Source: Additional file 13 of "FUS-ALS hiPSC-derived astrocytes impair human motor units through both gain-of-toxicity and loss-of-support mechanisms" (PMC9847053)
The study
The authors grow human motor neurons, with or without astrocytes, in one compartment of a microfluidic device and human muscle cells in the other, joined by microgrooves that neurites can cross. The motor neurons and astrocytes are made from stem cells of ALS patients with FUS mutations or from gene-corrected controls. They test how astrocytes affect motor neurons and neuromuscular junctions.

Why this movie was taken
It is the myotube control for the junction recordings. In those, KCl is added to the motor neuron/astrocyte side; for this control, 50 mM KCl is applied directly to the myotube compartment. Myotubes, from healthy-donor primary myoblasts, are loaded with the calcium dye Fluo-4 (green, brighter when calcium rises). Recordings were made on day 28 of coculture on a confocal microscope with a 10X objective. Single field, 51 frames. The motor neuron genotype, presence of astrocytes, frame interval, moment of KCl addition and scale are not stated for this file.

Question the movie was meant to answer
Does Fluo-4 signal in the myotube compartment change when KCl is applied directly, and if so in which cells and when?

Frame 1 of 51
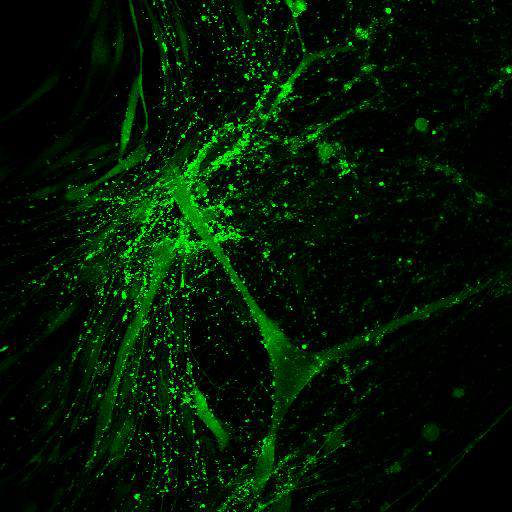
These are human myotubes, multinucleated muscle cells fused from myoblasts, sharing their compartment with any motor neurites that have grown in through the microgrooves. A resting myotube keeps cytosolic calcium low by pumping it into the sarcoplasmic reticulum and out of the cell. Normally, acetylcholine from a motor axon depolarizes the membrane, the voltage sensor Cav1.1 opens RyR1, and stored calcium floods the cytosol. Applying 50 mM KCl directly should skip the synapse: it collapses the potassium gradient and depolarizes the muscle itself, testing whether this excitation–calcium machinery works. Neurites here would be depolarized too, so some transmitter release could contribute.

The long, smooth myotubes, including one that branches into three arms, hold moderate, even Fluo-4 signal, while many neighbours are barely visible. This fits intact, dye-retaining cells at rest, although KCl timing is unknown and one frame cannot separate calcium from dye loading, cell thickness or focus. The brightest signal is punctate, clustered around the myotubes and strung along fine tracks. The tracks are probably neurites or thin cell processes, and the puncta could be varicosities, dye trapped in organelles or cell fragments; Fluo-4 does not identify them. The scattered round bodies may be detached or dying cells. A response would appear as brightening within the smooth myotube cytoplasm.

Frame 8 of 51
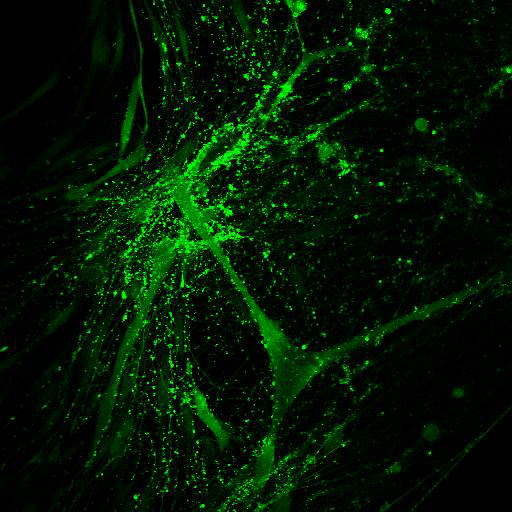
The myotubes show no calcium response through frame 8. The branched myotube, the tapering one beside it and the fainter neighbours show no abrupt brightening of their smooth cytoplasm, no wave travelling along their length and no shortening, so there is no sign yet of a calcium release large enough to drive contraction. Pumping into the sarcoplasmic reticulum and out of the cell is presumably balancing leak. The simplest reading is a baseline before KCl arrives, but the addition time is unknown, and a transient shorter than the frame interval could be missed.

The baseline does drift in opposite directions across the culture: the tapering myotube, the slender margin cells and the puncta around them dim by roughly a tenth to a fifth, while puncta and cytoplasm along the branched myotube's long arm brighten by about as much. Since muscle cytoplasm and puncta shift together by region, a slow tilt in focus explains this better than falling and rising calcium. The puncta keep their positions, with no coordinated flash along the tracks, which fits trapped dye or fragments, though quiet varicosities would look the same.

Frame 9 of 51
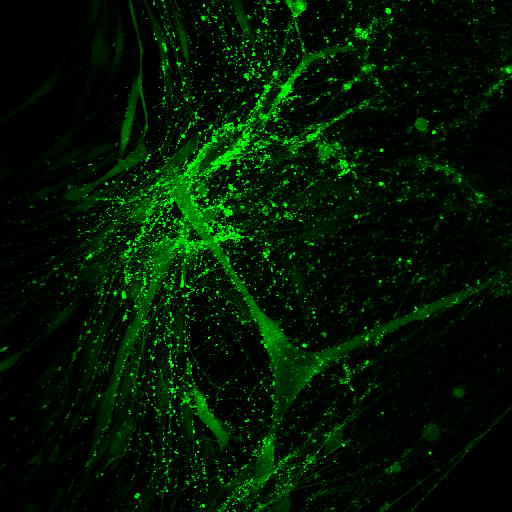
One cell has begun to raise its calcium while most myotubes have not yet responded. A slender, previously faint cell at the margin of the field, on the side away from the branched myotube's long arm, more than doubles its Fluo-4 signal within one frame interval. Its neighbours dim in the same frame, so a local change in focus or illumination is a poor explanation. It could be firing spontaneously, but it is probably the first cell to meet KCl arriving from that side.

The branched myotube keeps its shape and stays near its resting signal, so it shows no cell-wide release. The tapering myotube and its slender neighbours dim abruptly, as do the puncta around them, while puncta and cytoplasm beyond the hub brighten modestly. Because every structure in a region shifts the same way, this looks like a step in the focus tilt seen during the baseline, perhaps from the device being disturbed as liquid was added, and not calcium falling in one half of the culture and rising in the other. The puncta beyond the hub therefore give no clear sign of synchronized neurite activity.

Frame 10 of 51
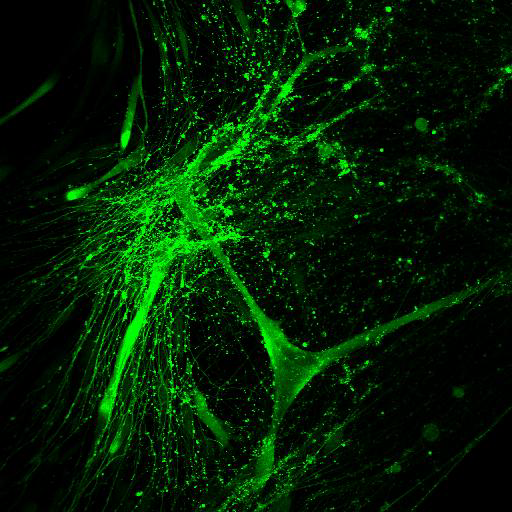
Calcium has now risen abruptly across the culture's early side, following the margin cell that rose at frame 9 and stays high; KCl has probably arrived. The tapering myotube beside the branched one fills with Fluo-4 signal along nearly its whole length, about three- to fivefold within one frame interval, as expected if depolarization opened Cav1.1 and drove RyR1 release. A second slender cell at the field margin also brightens, while two neighbouring cells brighten most at one end, perhaps where KCl reached them first or where dye-filled cytoplasm is thickest.

The fine processes fanning out from the hub light up as continuous threads. That suggests many are living neurites admitting calcium through voltage-gated channels, so reading their puncta as mere trapped dye or fragments is too narrow for this region. Transmitter release could therefore add to the muscle response.

The branched myotube rises only by about a third to a half, and cells and puncta beyond it change little, arguing against a general focus or illumination change. Spreading KCl or unequal excitability could explain the difference. No clear shortening is visible.

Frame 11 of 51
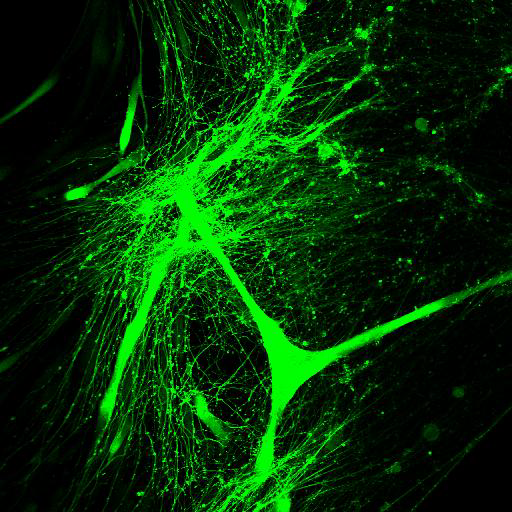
The branched myotube has now released calcium throughout its shared cytoplasm: within one frame interval Fluo-4 climbs from its partial rise to display saturation in its body and much of all three arms, with the long arm patchier toward its far end. Its weak response at frame 10 was therefore a delay, not poor excitability. The tapering myotube and the slender cells beyond it stay high, and another cell at the field edge below the branched myotube joins in. Recruitment from the tapering myotube's side toward the branched one fits a spreading KCl front, with Cav1.1–RyR1 release then filling each cell too fast to resolve.

As calcium rises, the free edge of the branched body between its long and lower arms begins to draw inward, while puncta just outside it stay put. Inward bowing is what contraction of a cell anchored at its arm tips would produce, although swelling or loosened attachment cannot be excluded.

Neurite-like processes follow the same order, lighting up as continuous threads beyond the hub, between the two myotubes and around the lower arm. Because nerve and muscle rise together, direct depolarization and added transmitter release cannot be separated.

Round bodies at and just beyond the hub also roughly double their signal, so these are probably living cells; those farther out remain unchanged. Saturation hides the myotubes' peak calcium.

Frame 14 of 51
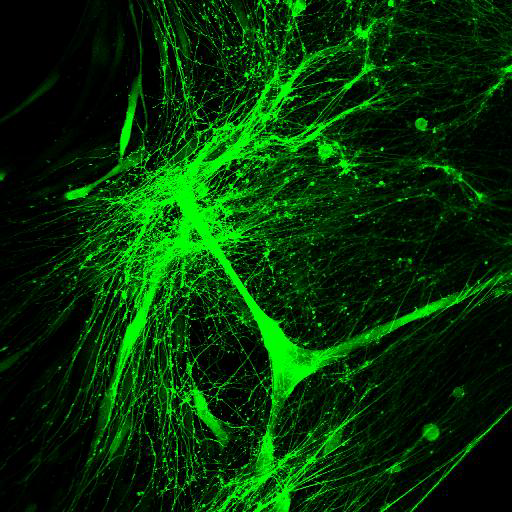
The myotubes are now clearing calcium while neurite-like processes stay elevated. Fluo-4 falls first in the earlier responders, the tapering myotube and a slender cell at the margin. The branched myotube holds its plateau through frame 12, then dims in its long and lower arms and patchily in its body, while the arm toward the hub remains saturated. In skeletal muscle, release from the reticulum inactivates during maintained depolarization (PMC6053751), letting SERCA refill the store; that probably happens here, though KCl dilution could contribute.

The branched body goes on drawing in its free edge, so its waist is about a sixth narrower than at rest by frame 13–14. Contraction against anchored arm tips is the simplest explanation, because the shape change follows the calcium rise directly.

Recruitment meanwhile continues past the long arm to the far corner, as expected of a spreading KCl front. Isolated round bodies respond in the same order, one beyond the hub at frame 12 and one nearer the far corner at frame 13, so these too are probably living cells, of unknown type. Threads along the dimming arm become distinct and stay bright, so nerve and muscle now separate in time: the neurites probably sustain calcium entry or clear it more slowly.

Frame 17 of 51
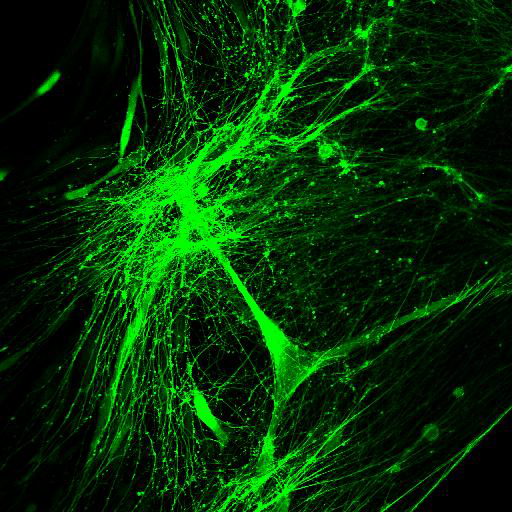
The myotubes keep clearing calcium, but unevenly within a single cell. The branched myotube's body and long arm lose most of their Fluo-4 signal by frame 16 and then fall more slowly, while the arm toward the hub and its junction with the body stay saturated. Such a contrast can persist in shared cytoplasm because buffers and SERCA limit calcium spread; local differences in release or reuptake could set it, and a thicker arm would exaggerate it. The free edge of the body that had drawn inward rebounds only partly as calcium falls, and the opposite edge now starts to retreat too, so relaxation is incomplete. The tapering myotube also fades, exposing threads that remain brighter than before KCl, which strengthens the case for a more sustained calcium rise in neurites.

Two cells move the opposite way. The short spindle cell between the two myotubes brightens over much of its length, and a slender margin cell, dim at frame 14, flares at one end from frame 16. Both lie on the early-responding side, so a single spreading KCl front does not explain their timing; delayed or repeated store release is probable. The round body nearer the far corner now dims, so its rise was transient.

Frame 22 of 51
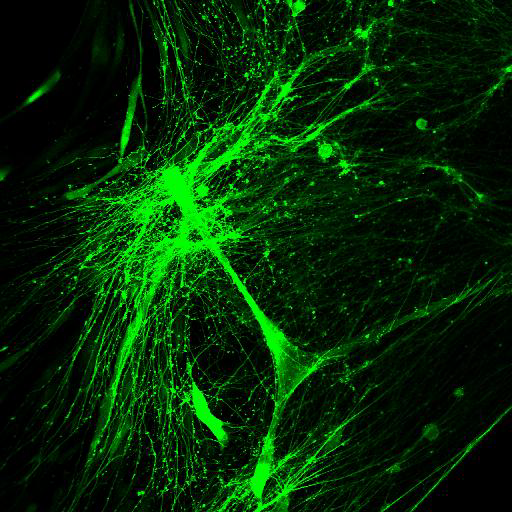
Calcium handling now splits into two patterns: slow clearance in most myotube cytoplasm, and a second, local rise in a few places. The branched myotube's body and long arm keep dimming gradually, as does one slender margin cell, consistent with continued SERCA uptake and extrusion. Slow recovery is expected in cultured human myotubes, which contain little SERCA (PMC4545874).

Meanwhile a thick, smooth-edged segment inside the hub fills to saturation over several frames, and a sharply bounded patch near the end of the lower arm appears around frames 18–19 and enlarges. These could be ends of the branched myotube or separate cells lying against it. The short spindle cell's high calcium spreads into its dimmer end, while the flare in the margin cell shifts along its length as the original end fades. Such slow, directional spread differs from the near-instant first response, and suggests calcium-induced release from stores or local calcium overload rather than synchronous Cav1.1–RyR1 activation.

Neurite-like threads beyond the hub have lost around half of their rise, so calcium is leaving them too, only later than it leaves the long arm. Threads on the early-responding side are still slightly brightening, but faint neighbouring cells that never responded brighten with them, so recovering focus may contribute. The branched body stays narrower than at rest.

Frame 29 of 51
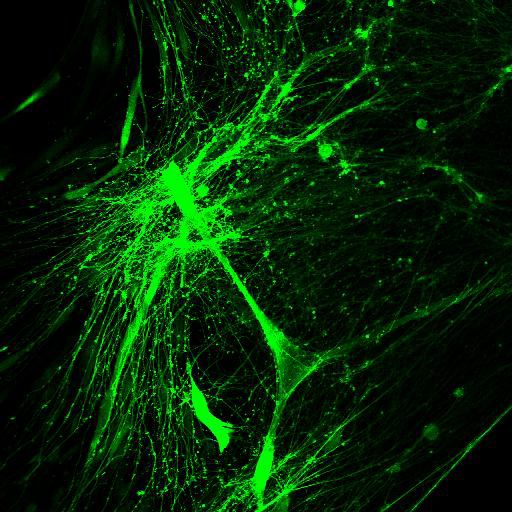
The myotubes' second calcium rise is now spreading slowly inside individual cells while the first response keeps fading. In the short spindle cell, high Fluo-4 signal reaches the formerly dim, forked end by about frame 24 and stays saturated. The patch in the lower arm spreads both ways, outward to the arm's end and toward the branched body, but the body itself dims further and the long arm is back near its resting signal. The tapering myotube, which had been clearing, refills near its hub end from about frame 23; that segment expands over several frames and then stops at a sharp border, while the far end stays dimmer.

These rises start in different places and move in different directions, so each cell probably propagates its own wave, with released or entering calcium triggering release from neighbouring stores. Sustained depolarization may be overloading the calcium pumps; injury is another possibility. The margin cell's flare still travels and fades behind its front, so local recovery is possible there, whereas the spindle cell does not recover.

Neurite-like threads are still above their resting signal but lose more of their rise everywhere beyond the hub, perhaps as calcium entry slows. The branched body continues to narrow gradually rather than relaxing.

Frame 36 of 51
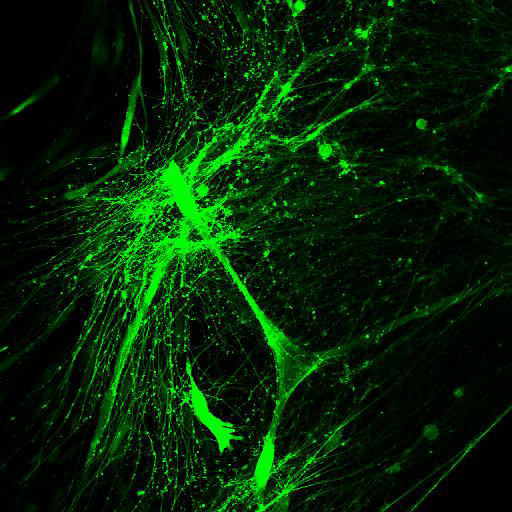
The first calcium response keeps winding down, while the second rise persists in a few cells and in some still travels. In the short spindle cell, saturation extends gradually into its narrow tip and into several finger-like branches at the forked end. Calcium is probably reaching thin processes that were too dim to see before, although new protrusion or local reshaping of the cell edge could look the same. This cell shows no sign of recovery, as expected if entry and release outpace its pumps, or if its membrane is damaged.

The margin cell's flare keeps moving outward along the cell and becomes shorter but brighter again as it enters the narrow end, while the cytoplasm behind it recovers. That is a self-sustaining wave, not a fading remnant. The lower-arm patch dims at the end away from the branched body while its leading edge slows to a creep. The tapering myotube stays high near the hub but does not fill its far end. The branched body and many neurite-like threads dim slightly, and the long arm holds near its resting signal, consistent with slow clearance, with bleaching a possible contributor. The branched body remains drawn in.

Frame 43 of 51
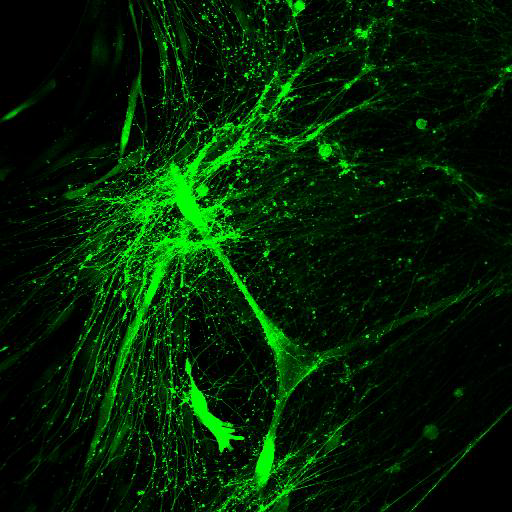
Bulk calcium clearance has slowed almost to a halt, and the second rise now changes mainly at its edges. In the thick hub segment, the blunt outer end begins to lose Fluo-4 signal, while saturation creeps a little further along the segment toward the branched myotube's arm. The lower-arm patch likewise fades at its trailing end and advances only slightly. The margin cell's flare travels on toward the field edge as a short, bright band with recovered cytoplasm behind it. Together these suggest slow waves that leave recovery behind them, probably through pump uptake and inactivation or depletion of release. Fluo-4 cannot separate these.

The margin cell also starts to shorten: its inner end, where the flare began, pulls back and leaves a thin strand along its former path. Contraction or retraction after the cell lost its hold could both do this.

The short spindle cell is still saturated, and its fingers change only slightly, so it shows no recovery. The branched body, long arm and neurite-like threads hold or dim marginally, within what bleaching could cause. Threads remaining above baseline fit continuing depolarization, though impaired clearance is possible.

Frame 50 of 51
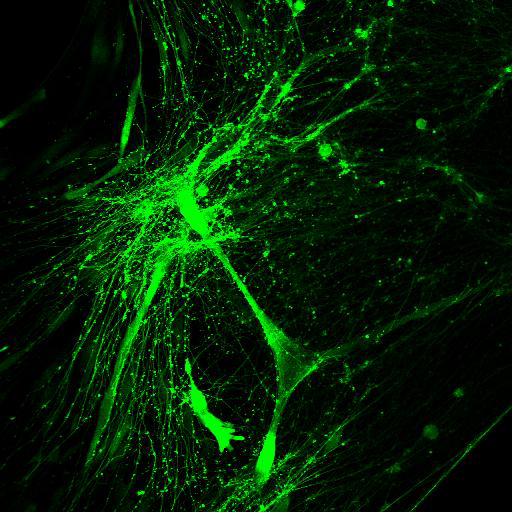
The slow calcium waves are still moving, with recovery following behind them, while the rest of the culture changes little. In the thick hub segment, the loss of Fluo-4 signal that began at the blunt outer end moves progressively inward, exposing neurite-like threads there, while the bright front pushes further toward the branched myotube's arm. The lower-arm patch does the same, losing signal at its trailing end as its leading edge advances again toward the branched body. The margin cell's flare runs on to the edge of the field and passes out of view. Such ordered movement fits pumps overtaking release and entry behind a travelling wave; bleaching alone would not sweep along a cell.

The margin cell's inner end pulls back further, by roughly a sixth of its visible length in this interval, so this cell clearly shortens.

The short spindle cell, which had shown no recovery, now loses some saturation along its edges and at a finger near the fork. Calcium may be starting to fall, though dye loss or slight retraction could look similar.

The branched body, long arm and threads barely change, and no second synchronous response occurs. Threads still above baseline fit continuing depolarization, but KCl washout was not shown.

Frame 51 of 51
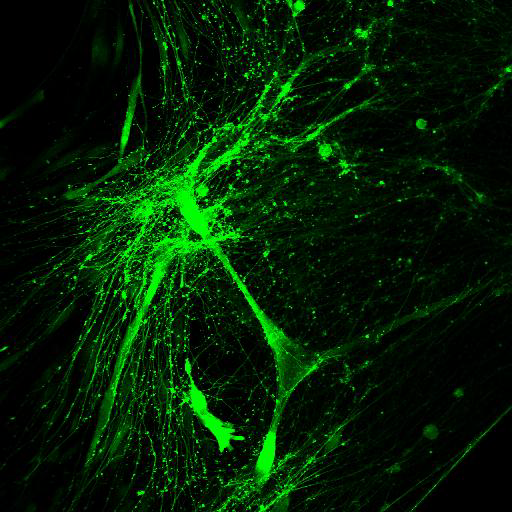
The culture shows no new synchronous calcium event in this last interval, but the slow waves have not stopped: the hub segment loses a little more signal behind and gains a little ahead, the lower-arm patch creeps toward the branched body, and the last of the margin cell's flare leaves the field. The slow clearance in the second-rise cells is therefore unfinished when recording ends, and whether the spindle cell, now dimming slightly in its middle, recovers fully stays open.

Taken together, the muscle compartment answered once as a group, quickly and in sequence across neighbouring cells, from one margin cell at frame 9 to the far corner by frames 13–14. Most myotube cytoplasm then cleared calcium, while a few cells developed slow, local second rises. That supports working excitation–calcium machinery in the responding myotubes, most simply through direct depolarization by KCl. It does not isolate muscle, because the neurite-like threads rose with it and transmitter release was not blocked in anything shown. The branched body narrowed with its calcium rise and a margin cell shortened late, so calcium probably reached the contractile machinery, but force was not measured and other causes of retraction remain possible.

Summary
Depolarized muscle normally opens Cav1.1, which gates RyR1 to release stored calcium; pumps then clear it. High KCl should trigger this without a synapse. Through frame 8 the myotubes showed no calcium response, only a regional drift that looks optical. At frame 9 one margin cell more than doubled its Fluo-4 signal. At frame 10 the tapering myotube and several slender cells brightened within one frame interval, together with neurite-like processes around the hub. The branched myotube followed fully at frame 11, and recruitment reached the far corner by frames 13–14, consistent with spreading KCl. As its calcium rose, the branched body drew its free edge inward. Most myotube cytoplasm then cleared calcium, fastest until about frame 16; the long arm was back near rest by frame 29, while the neurite-like threads declined more slowly. From about frames 16–19 a few regions developed slow second rises: the short spindle cell, hub segment, lower-arm patch and margin cell, with the tapering myotube refilling from about frame 23. Several behaved as travelling waves with recovery behind them and were still moving at frame 51. The margin cell shortened from about frame 40, and the branched body stayed narrower than at rest.

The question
Yes: Fluo-4 signal in the myotube compartment changes strongly. A margin cell responds at frame 9, the tapering myotube and other slender cells at frame 10, the branched myotube fully at frame 11, and more distant processes by frames 13–14. Several round bodies respond in the same order; some faint cells change little. Neurite-like processes respond too. In three of the paper's recordings with KCl on the neuron side, different fields brightened much less and without such a sweeping front. The movie answers which cells respond and in what order clearly, but the cause only partly. KCl addition is not marked, seconds cannot be assigned, and saturation hides peak size. No vehicle addition or transmitter block is shown, so flow effects and nerve-driven activation remain possible. Frames 9–14 carry the main evidence, and frames 16–51 the aftermath.

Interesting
First, slow second rises travel within single cells, from different starting places, and several leave recovered cytoplasm behind. They could be store-release waves, calcium overload or membrane injury. In skeletal muscle cells, depolarization is known to evoke a fast RyR1 signal and a slower IP3-receptor signal (PMC6026899), which is one candidate. I am confident of the spread, but not of its cause. RyR or IP3-receptor block, calcium-free medium and a membrane-damage dye would help separate these.

Second, neurite-like threads lose calcium signal more slowly than the branched myotube's long arm, though by frame 22 those beyond the hub had already lost around half of their rise. This could mean prolonged calcium entry or slower removal in axons. I am fairly confident of the difference, less so of their identity. A neuron-restricted calcium reporter, tubulin staining, calcium-channel blockers and KCl washout would test it; acetylcholine-receptor block would show whether transmitter contributes to the muscle rise.

Third, the branched body narrows by about a sixth by frames 13–14 and about a third by the end, and a margin cell pulls in one end late. Puncta beside the branched body do not move, so I am confident of the shape change. Contraction explains the early part best, but swelling, lost adhesion or injury could explain the slow part. Sarcomere staining, a myosin inhibitor and faster brightfield recording would help.

